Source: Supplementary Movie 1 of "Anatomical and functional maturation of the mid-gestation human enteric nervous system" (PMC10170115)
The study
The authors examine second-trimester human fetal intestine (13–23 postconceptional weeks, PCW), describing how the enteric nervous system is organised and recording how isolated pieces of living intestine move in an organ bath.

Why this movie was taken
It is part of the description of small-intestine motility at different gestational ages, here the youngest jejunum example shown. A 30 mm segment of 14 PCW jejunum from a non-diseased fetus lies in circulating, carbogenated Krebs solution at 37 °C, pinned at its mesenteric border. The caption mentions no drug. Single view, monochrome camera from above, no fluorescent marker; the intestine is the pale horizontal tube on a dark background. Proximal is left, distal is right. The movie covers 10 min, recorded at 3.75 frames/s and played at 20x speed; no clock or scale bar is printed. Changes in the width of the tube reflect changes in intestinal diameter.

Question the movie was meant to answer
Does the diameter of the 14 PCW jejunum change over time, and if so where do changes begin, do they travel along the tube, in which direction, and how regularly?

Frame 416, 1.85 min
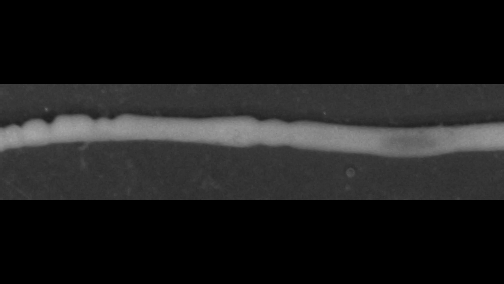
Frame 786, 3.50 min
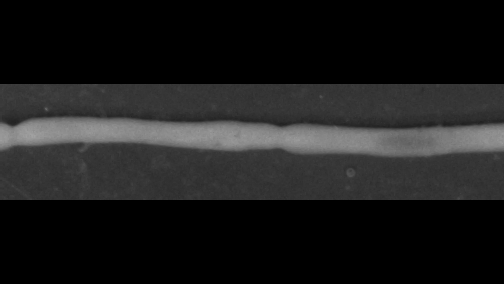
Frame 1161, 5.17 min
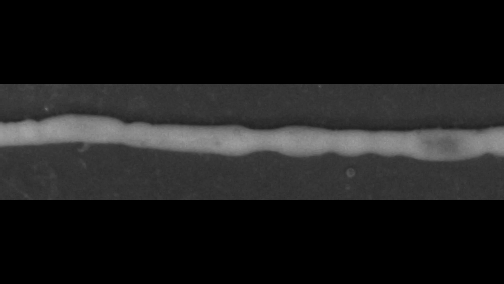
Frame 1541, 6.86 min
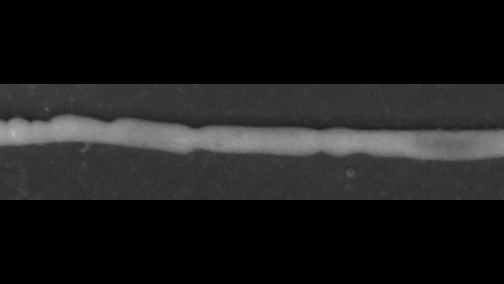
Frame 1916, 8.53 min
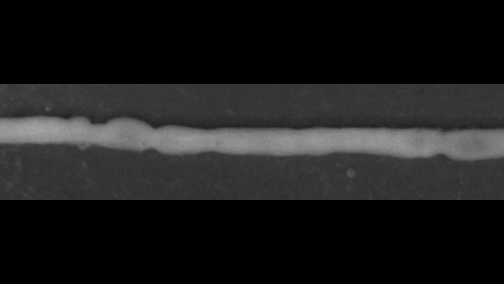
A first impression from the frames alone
Separate contraction sites share one clock rate so closely that equally spaced frames freeze them. Seen: the evenly spaced contact-sheet frames are about 17.1 s apart. From about 1.85 to 4.0 min the middle notch appears in nearly the same place and shape in most of them, and the distal-half ring does the same from about 8.3 to 9.7 min. Off-schedule frames (3.50, 5.17 and 8.53 min) catch different shapes within seconds, so these are beats and not standing constrictions. Inference: both sites repeat at close to half the sampling interval, about 8.6 s, with little accumulated phase drift over minutes, although no wave joins them. The crowded proximal jejunum is not frozen in the same way. A common intrinsic period set by temperature and cell type would explain equal rates. Weak electrical coupling below the threshold for contraction would also explain sustained phase relations. The second possibility would mean that a pacemaker network extends further than the visible contractions at 14 PCW.

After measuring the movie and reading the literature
Fetal gut contraction sites share similar, not locked, rhythms
Two patches of one 14-week human fetal intestine each beat about every 8.5 seconds, so still frames 17 seconds apart seemed to freeze them, but patches active together usually slipped out of step (7 of 8 pairs in four movies), so a hidden link is not shown.

Nothing in these recordings tests cause: there is no cut, blocker, electrical trace or temperature trace, and this is one specimen.

In this 14-week human jejunum, contractions occur in separate patches. Each sends shallow rings outwards and is bounded by nearly still wall. The first reader noticed that frames 17 s apart repeat the same notch, first in the middle and later in the distal half, and suggested a shared clock or a hidden pacemaker network.

The pixel observation is right. The middle site beats every 8.48 s (14 beats) and the distal site every 8.48 s (10 beats) in the two windows named. A strobe scan peaks at 17 s for both sites. Consecutive frames show moving rings. But the freeze weakens at the same sites in other windows, and the two episodes are minutes apart, so they say nothing about relative phase.

Patches active together are the real test. I compared eight pairs in four movies. Seven of eight slipped by more than half a cycle: three of three here, one of one in the 14-week duodenum with TTX, and three of three in the 18-week duodenum with TTX. A strict single clock therefore does not fit this movie. Similar rates from similar tissue remain the ordinary account, which is inference.

Two episodes went the other way. Here, the middle and distal patches abut, slip by about half a cycle, then hold phase for nine beats, with waves meeting at a fixed column; so the reader's 'no wave joins them' fails for that period. In the 14-week duodenum at baseline, two patches hold phase for 13 beats across a quiet gap. Pairings taken from different times do as well in 30-44% of cases, and simulated independent clocks often do if their periods are equal, though rarely if they differ by 0.3 s. Coupling is neither shown nor excluded.

The quiet distal wall pulses faintly. Its coherence with the middle patch exceeds time-shifted windows at one column clearly and at others marginally. Flat phase and edges moving together suggest passive dragging, but the volume test failed to show it.

The paper plots these patches for 300 s and reports their rate as putative myogenic ripples, without comparing sites in the parts I read. The nearest result is phase slips between weakly coupled oscillators in the intestine; latent rhythms revealed by cutting chick caecum are also in print. What remains new is a small set of human fetal measurements. I rate interest as low.

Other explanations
1. Local electrical or muscle coupling between neighbouring patches (about 20%, may coexist). For: 1 episode in the main movie in which patches abut, slip, then hold for 9 beats with waves meeting at x about 305-310; distal period shortened from 9.6 to 8.7 s. Against: non-simultaneous pairings do as well; the distal patch also sped up, 9.9 to 8.6 s, after the middle patch faded.
2. Long-range link through quiet wall (about 7%). For: Movie 5 held phase across a gap for 13 beats; the quiet distal end of the main movie (x=445-490, about 0.2 px) was coherent with the middle site at 0.57-0.74, above all 71 time-shifted windows at x=445, but matched by 8%, 10% and 1% of them at 460, 475 and 490. Against: flat phase over 45 px with lower coherence in the intervening wall, and 7 of 8 pairs slip.
3. Passive drag or hydraulic movement for the faint bands only (about 60% for those bands). For: flat phase and tube edges moving together, r 0.95-0.98 in 3 of 3 quiet zones in the early window; only 0.76-0.83 in the 2 late zones. Against: volume exchange not shown, correlations -0.10 and +0.15.
4. Strict single clock set by the bath: against, 3 of 3 pairs in this movie slip. A shared approximate rate is not excluded.
5. Standing constriction: rejected.
6. Duplication or lighting artefact: unlikely; a weak background component near 8.57 s exists in the late window (peak ratio 7 against 28-332 for the diameter in the two zones compared).

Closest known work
Nearest opened: PMC7494877 (opened in passages). Intestine as coupled ICC oscillators: where coupling is low, frequency steps, dislocations and phase slips appear. Same: slips and phase-holding between neighbouring oscillators. Different: continuous long waves, not isolated fetal patches.
Others:
- PMC10170115 (source, opened in passages): same movie and patches, no site-to-site phase.
- PMC9465477 (opened in full): simulated muscle alone gives local wave origins that drift, and annihilating collisions, without pacemakers.
- PMC5319669 (opened in passages): chicken embryo gut, TTX-insensitive waves, nucleation and V-shaped annihilation.
- PMC8874353 (opened in passages): chicken wave origins persist at a site once active.
- PMC11903454 (opened in passages): cut chick caecum pieces each show their own latent rhythm; faster regions suppress slower ones.
- PMC12373395 (opened in passages): two chicken organoids with different rhythms synchronise through smooth muscle, no effect of gap-junction blockers.
- PMC4740389 (opened in passages): weakly coupled oscillator model.
Left as new: only the measured between-patch periods, slips and two short plateaus in human fetal intestine, from few specimens.

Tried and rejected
- Phase-locking against non-simultaneous pairings: no excess in 2 of 2 plateaus or in the longer windows.
- Distal speed-up as proof of entrainment: it also happened without the middle patch.
- Volume exchange for quiet-zone bands: not shown.
- My earlier claim that the late proximal patch ran steadily at 10-11 s: withdrawn. Local intervals there are irregular, 7.5-17 s, in criss-crossing waves.
- My earlier statement that no held phase occurred in Movies 5 and 6: withdrawn; Movie 5 holds for 13 beats.
- Movie 5 slips around 335 s and after about 450 s: not counted, because waves overlap and single-component fit is poor (variance 0.48-0.54 in windows including them; map).
- Columns near x=405 and 445 in the main movie have poor edges at the dark spot in some periods and were not used then.
- The main-movie plateau R depends on record length: 0.97 (fit in its own window), 0.92 and 0.84 (longer records).

